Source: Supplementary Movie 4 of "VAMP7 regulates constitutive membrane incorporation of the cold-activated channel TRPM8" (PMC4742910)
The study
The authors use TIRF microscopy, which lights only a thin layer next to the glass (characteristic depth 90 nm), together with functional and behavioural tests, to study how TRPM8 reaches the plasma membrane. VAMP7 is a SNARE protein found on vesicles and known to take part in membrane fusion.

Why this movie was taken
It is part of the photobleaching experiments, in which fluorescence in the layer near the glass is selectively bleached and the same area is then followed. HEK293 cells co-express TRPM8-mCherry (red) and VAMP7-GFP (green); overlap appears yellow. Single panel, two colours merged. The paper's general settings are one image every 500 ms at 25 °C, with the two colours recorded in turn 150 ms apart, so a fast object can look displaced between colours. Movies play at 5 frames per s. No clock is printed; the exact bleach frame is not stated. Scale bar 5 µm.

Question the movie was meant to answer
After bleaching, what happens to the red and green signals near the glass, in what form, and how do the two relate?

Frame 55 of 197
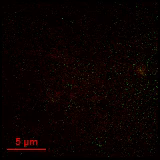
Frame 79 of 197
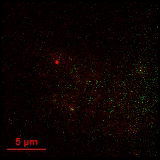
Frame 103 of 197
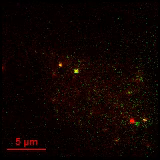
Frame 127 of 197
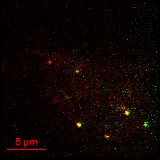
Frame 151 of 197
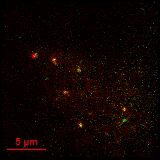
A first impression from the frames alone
The diffuse TRPM8 pool recovers before the bright carriers and is kinetically uncoupled from them. Frames and notes: the TRPM8 haze roughly doubles over about 30 s after frame 55, when bright carriers are fewest, then plateaus. Carriers keep accumulating, and a burst arrives at frame 165 with no added haze. If visible carriers fed a surface pool, haze gain should follow carrier visits. Inference: the haze is probably refilled by another route (lateral mixing from dorsal membrane, ER, unresolved small vesicles or fluorophore recovery), or insertion is balanced by fast removal. This bears on whether bright double-positive carriers are the main delivery route or a storage/endosomal pool.

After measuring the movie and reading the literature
Diffuse glow returns before bright vesicles after bleaching
In one cell, after the layer near the glass is bleached, a faint glow of both the cold channel TRPM8 and its partner VAMP7 returns earlier than the bright vesicles, but the claimed 30-second timing and the absence of extra glow at the late burst are wrong, and a separate delivery route to the cell surface is untested.

The tests that would identify the haze - an extracellular pH-sensitive TRPM8 tag, an ER marker and fixed cells - do not exist for this recording. What follows is one cell, with partial repetition in one other bleaching movie.

Selective bleaching darkens TRPM8 and VAMP7 near the glass and spares most of the cell, so the order of return hints at sources. Here the haze does return first: half-recovery takes 25-33 frames for red haze and 37-54 for red carriers across five thresholds, with the same order in green. The lag survives a bootstrap in both colours. Synthetic movies with one shared time course still produce a false lag of 9-13 frames at threshold 10, against 21 observed, so its size is less certain than its sign.

Three details of the first reading fail. Matching Fig. 4c panels by eye gives about 2.2 s per frame, so the haze time constant is 75-80 s, near the authors' 90 s for total VAMP7-pHluorin. The burst at frame 165 does bring extra haze, larger than all 25 comparison steps in each colour, also 10-35 pixels away. And haze and carriers are not independent: r=0.31 at zero lag and rho 0.45 in space, though halo may contribute.

The negative inference, that visible carriers do not fill the haze, has limited support. By frame 85 haze had gained 35,800 units while all ended tracks carried about 5,300. No local rise follows 25 carrier disappearances, whereas injected deposits are found unless they spread at 0.5 um2/s. Carriers above the glass look dimmer than they are, so the budget is a guide.

For the positive source, lateral inflow is disfavoured because edges do not lead, although the middle third is unexplainedly slow. Dye recovery alone is unlikely: two dyes behave alike and nocodazole panels stay dark. I favour dim or slightly deeper vesicle membrane plus some true surface channel. The haze contains VAMP7, is highest inside the footprint, and in Movie 3 red leads near the perinuclear cloud but not far from it. Against me, green in Movie 3 leads there too, an earlier whole-footprint count showed no clear red lead and the reverse in green, and relative gain is not higher in the centre.

The paper itself reports that much near-membrane TRPM8 stays intracellular, and earlier work saw vertical vesicle motion. The result is a measurable, fairly ordinary feature of recovery in a thin light layer; a second delivery route is untested.

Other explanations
1. Visible bright carriers supply the haze by fusion (about 12%). Against: haze gained about 35,800 units by frame 85 and 57,500 by 115, while the tracks ended by then sum to about 5,300 and 26,000. No deposit after 25 disappearances (3-9 px ring -1.22±0.41; the 44-event version -0.82±0.22). Limits: loss of the carrier's own halo biases these down, injected full deposits are found at D=0.02-0.1 um2/s (about +2.7) but not at 0.5 (+0.11), and carriers above the glass look dimmer than they are. 
2. Lateral inflow from unbleached dorsal membrane (about 13%). Edge-first recovery expected; tau is flat (33, 37, 34, 39, 30 frames edge to centre) and the edge is not ahead (0.32 v 0.46-0.54 recovered). A first analysis that took the cropped right border as cell edge did look edge-first (tau 33 to 65). The middle third is slower (52 v 26-27 frames left and right), which is not explained. 
3. ER (about 10%): not testable here. 
4. Fluorophore dark-state recovery (about 8%): photoswitching is a known FRAP artefact (PMC4169462, abstract). Similar tau in two different dyes and dark nocodazole panels in Fig. 3b argue against it; no fixed-cell control exists. 
5. Detection bias or display scaling (about 7%): can produce part of the lag in synthetic data (9-13 of 21 frames at threshold 10) but not all of it at thresholds 6 and 25.

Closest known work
Nearest: PMC4742910 (source, opened): total TIR-FRAP recovery from inside, tau about 90 s. Same process; left as new is only the split showing haze ahead of bright carriers. 
PMC2952625 (opened): TRPM8-EGFP puncta of about 320 nm moving in and out of the evanescent field, lateral D about 0.01 um2/s; no bleach recovery of haze. 
PMC4194048 (opened): review of thermoTRP traffic; nothing on haze in the passages returned. 
PMC4169462 (opened, but only a reference list passage returned; abstract): photoswitching artefacts in FRAP. 
PMC5525284 (abstract only): models lateral spread of cargo after fusion. 
PMC2794868 (abstract only): pHluorin TIRF of inserted channels.

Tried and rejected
Threshold artefact as the whole cause: rejected, though it can explain part of the lag. Background drift and gross defocus: rejected. Edge-first recovery: came from the cropped border. Haze increments after carrier losses: 5-frame windows r=-0.53 at lag 0, -0.16 at lag 1, and +0.08 at lag 2, not deposition; carriers added nothing to a supply model (R2 0.400 v 0.398). Local deposits: none, within the stated detection limit. Not runnable with these files: pH-sensitive TRPM8 tag, ER marker, fixed cells.

